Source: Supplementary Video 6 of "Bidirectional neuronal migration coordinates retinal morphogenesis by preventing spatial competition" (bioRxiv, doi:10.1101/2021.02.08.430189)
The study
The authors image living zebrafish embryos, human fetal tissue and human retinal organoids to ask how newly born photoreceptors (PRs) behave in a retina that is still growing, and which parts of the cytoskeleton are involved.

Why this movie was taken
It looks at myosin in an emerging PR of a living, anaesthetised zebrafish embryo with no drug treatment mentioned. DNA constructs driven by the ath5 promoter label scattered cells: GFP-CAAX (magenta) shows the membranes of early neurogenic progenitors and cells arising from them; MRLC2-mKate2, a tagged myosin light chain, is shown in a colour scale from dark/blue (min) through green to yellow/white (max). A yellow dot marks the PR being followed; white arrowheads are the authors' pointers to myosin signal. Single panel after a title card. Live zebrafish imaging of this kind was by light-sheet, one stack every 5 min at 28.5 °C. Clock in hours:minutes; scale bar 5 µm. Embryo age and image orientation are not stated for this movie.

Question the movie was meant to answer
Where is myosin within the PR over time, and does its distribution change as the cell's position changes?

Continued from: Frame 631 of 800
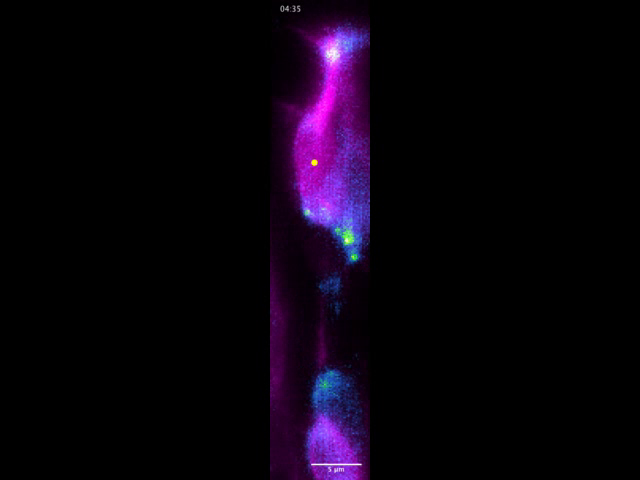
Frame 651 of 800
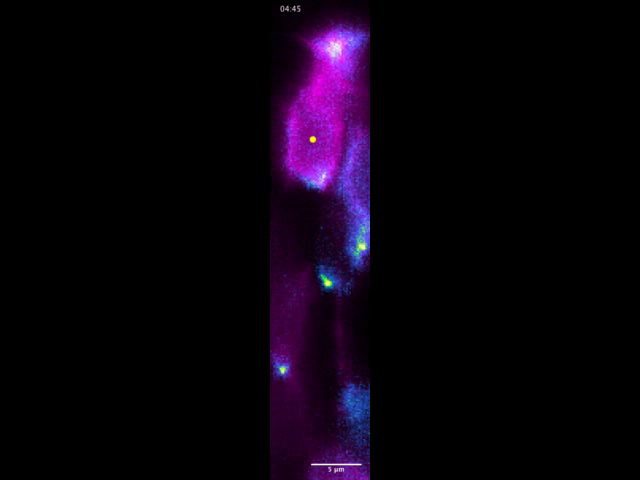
The photoreceptor nears its apical attachment, again moving its bulk first and its rear second. The marked position rises about 2.4 µm by 04:40, then holds while the base catches up, rising roughly 4 µm overall. The body changes from a broad-shouldered kite with a tapered tail to a rounded cell, and the process shortens into a thick neck. The attachment shifts apically by less than 1 µm, so drift explains only part of the advance.

Rear MRLC is diffuse in the tail at 04:40, then condenses into a basal rim with a corner spot as the tail retracts. The adjacent cell's patch is now separated by a dark gap, so this rim belongs to the photoreceptor much more clearly than before. That patch ends slightly deeper than at 04:35, so the adjacent cell's apparent apical advance did not continue.

Apical MRLC peaks at 04:40, during the body's advance, then dims and spreads while membrane there continues to gather. The myosin peak is therefore not a simple copy of the membrane signal, and some pull from ahead remains possible.

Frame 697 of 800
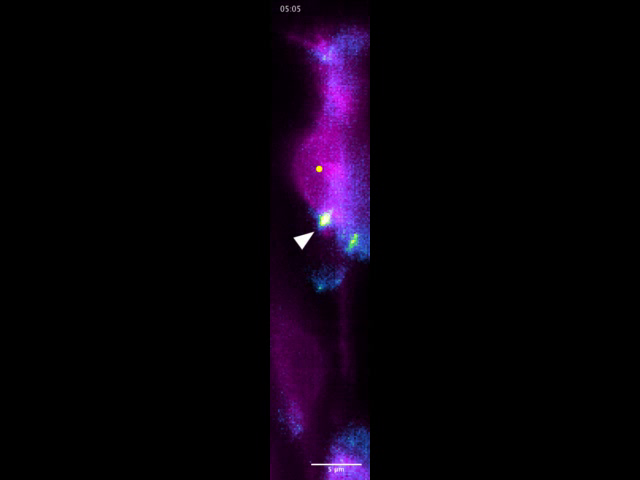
The photoreceptor loses ground just short of the apical surface. Its marked body slips about 3.7 µm basally by 04:55, recovers nearly 2 µm by 05:00, then drops about 1 µm again. Its base falls roughly 4 µm and then holds, while the neck stretches again. The deep neighbour's tip rises at 04:50 as the photoreceptor sinks, so tissue drift cannot explain the slip.

Rear myosin wanes during the setback: the MRLC rim becomes diffuse and stays weak through 05:00, then an intense, arrowed focus forms at the tapered base by 05:05. As at 03:05, recruitment follows slippage, perhaps to restart the push. The partial recovery at 05:00 happens without a focus and with the base almost still, so it may be contents shifting within the cell, or another force, and not a push from the rear. An unlabelled cell probably indents the concave neck; a progenitor rounding up for division could displace the body, but cannot be identified.

MRLC and membrane fade at the apical attachment by 04:55, so weaker apical pull is another possibility. The adjacent MRLC-rich cell overlaps the flank, but its own basal patch remains distinct from the new focus.

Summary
The photoreceptor makes a round trip through the retinal epithelium while an apical process keeps it attached. At 00:00–00:20 it leaves division with MRLC gathered apically, then its body descends about 35 µm in steps, with pauses and slips, to its deepest point at 02:25. MRLC stays mainly at the apical attachment until 01:55, with no lasting cap behind the body, so this leg probably depends on something other than rear myosin; stabilised microtubules are a candidate from zebrafish retinal ganglion cells (PMC5767219), but are unlabelled here. Strong basal MRLC appears at 02:00–02:25, before the turn. The cell then reverses, rising fast by 02:45 while its labelled neighbour stays deep. Myosin now recurs at the basal side, its new rear, as foci or rims, for example at 02:30, 03:30–03:35, 04:00 and 04:10. The body advances like an inchworm: bulk and tail often move in turn. It makes no net progress from 02:45 to 03:25, comes closest to the attachment at 04:40–04:45, slips at 04:50–04:55, and has not fully reached the apical surface by 05:05, when a strong rear focus forms again.

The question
Myosin distribution does change with the direction of movement. During descent MRLC is mostly apical (00:10–01:55); around the turn and during the return it repeatedly accumulates basal to the body, behind it (02:30, 03:05, 03:35, 04:00, 04:45, 05:05). Apical signal also persists or flares during the return, so this is an added rear pool and not a clean switch. The movie answers location and change clearly in outline, but only partly for individual signals: overlapping cells blur ownership from 02:00 to 02:55, at 03:20–03:40 and at 04:35. It cannot show that myosin drives the return. Foci sometimes precede movement, sometimes accompany it and, at 03:05 and 05:05, follow slippage; the rim at 04:45 precedes a slip. One cell, without perturbation, gives correlation only. Other evidence points both ways: in zebrafish retinal progenitors activated MRLC sits just basal to apically moving nuclei and myosin inhibition abolishes rapid apical moves (PMC2791877), whereas rapid apical moves of mouse rod nuclei use dynein and survive blebbistatin (PMC8356022). In a companion movie of this study, photoreceptors under the ROCK inhibitor Rockout stay elongated and spread in depth while controls form a thin apical layer, which supports contractility tissue-wide.

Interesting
Rear myosin comes and goes, and movement can outlast it (03:40–03:45). This could mean pulsed contraction followed by relaxation or recoil. I am moderately confident of the pulses, less of their role. Faster imaging with an actin reporter, then local myosin inhibition or laser ablation of the rear during the return, would test it.

Strong foci follow backward slips at 03:05 and 05:05. The cell may sense stretch or lost position and recruit myosin in response. Two events make this tentative. Many tracked cells, or displacing a body with optical tweezers, could show whether slippage triggers recruitment.

The photoreceptor slips near the apical surface while its neck is indented at 04:50–05:05. A progenitor rounding for division could be competing for space, but none is identifiable. Labelling all nuclei and membranes, then blocking progenitor division, would test whether slips become rarer; stalled return should conversely disturb apical mitoses if crowding matters.

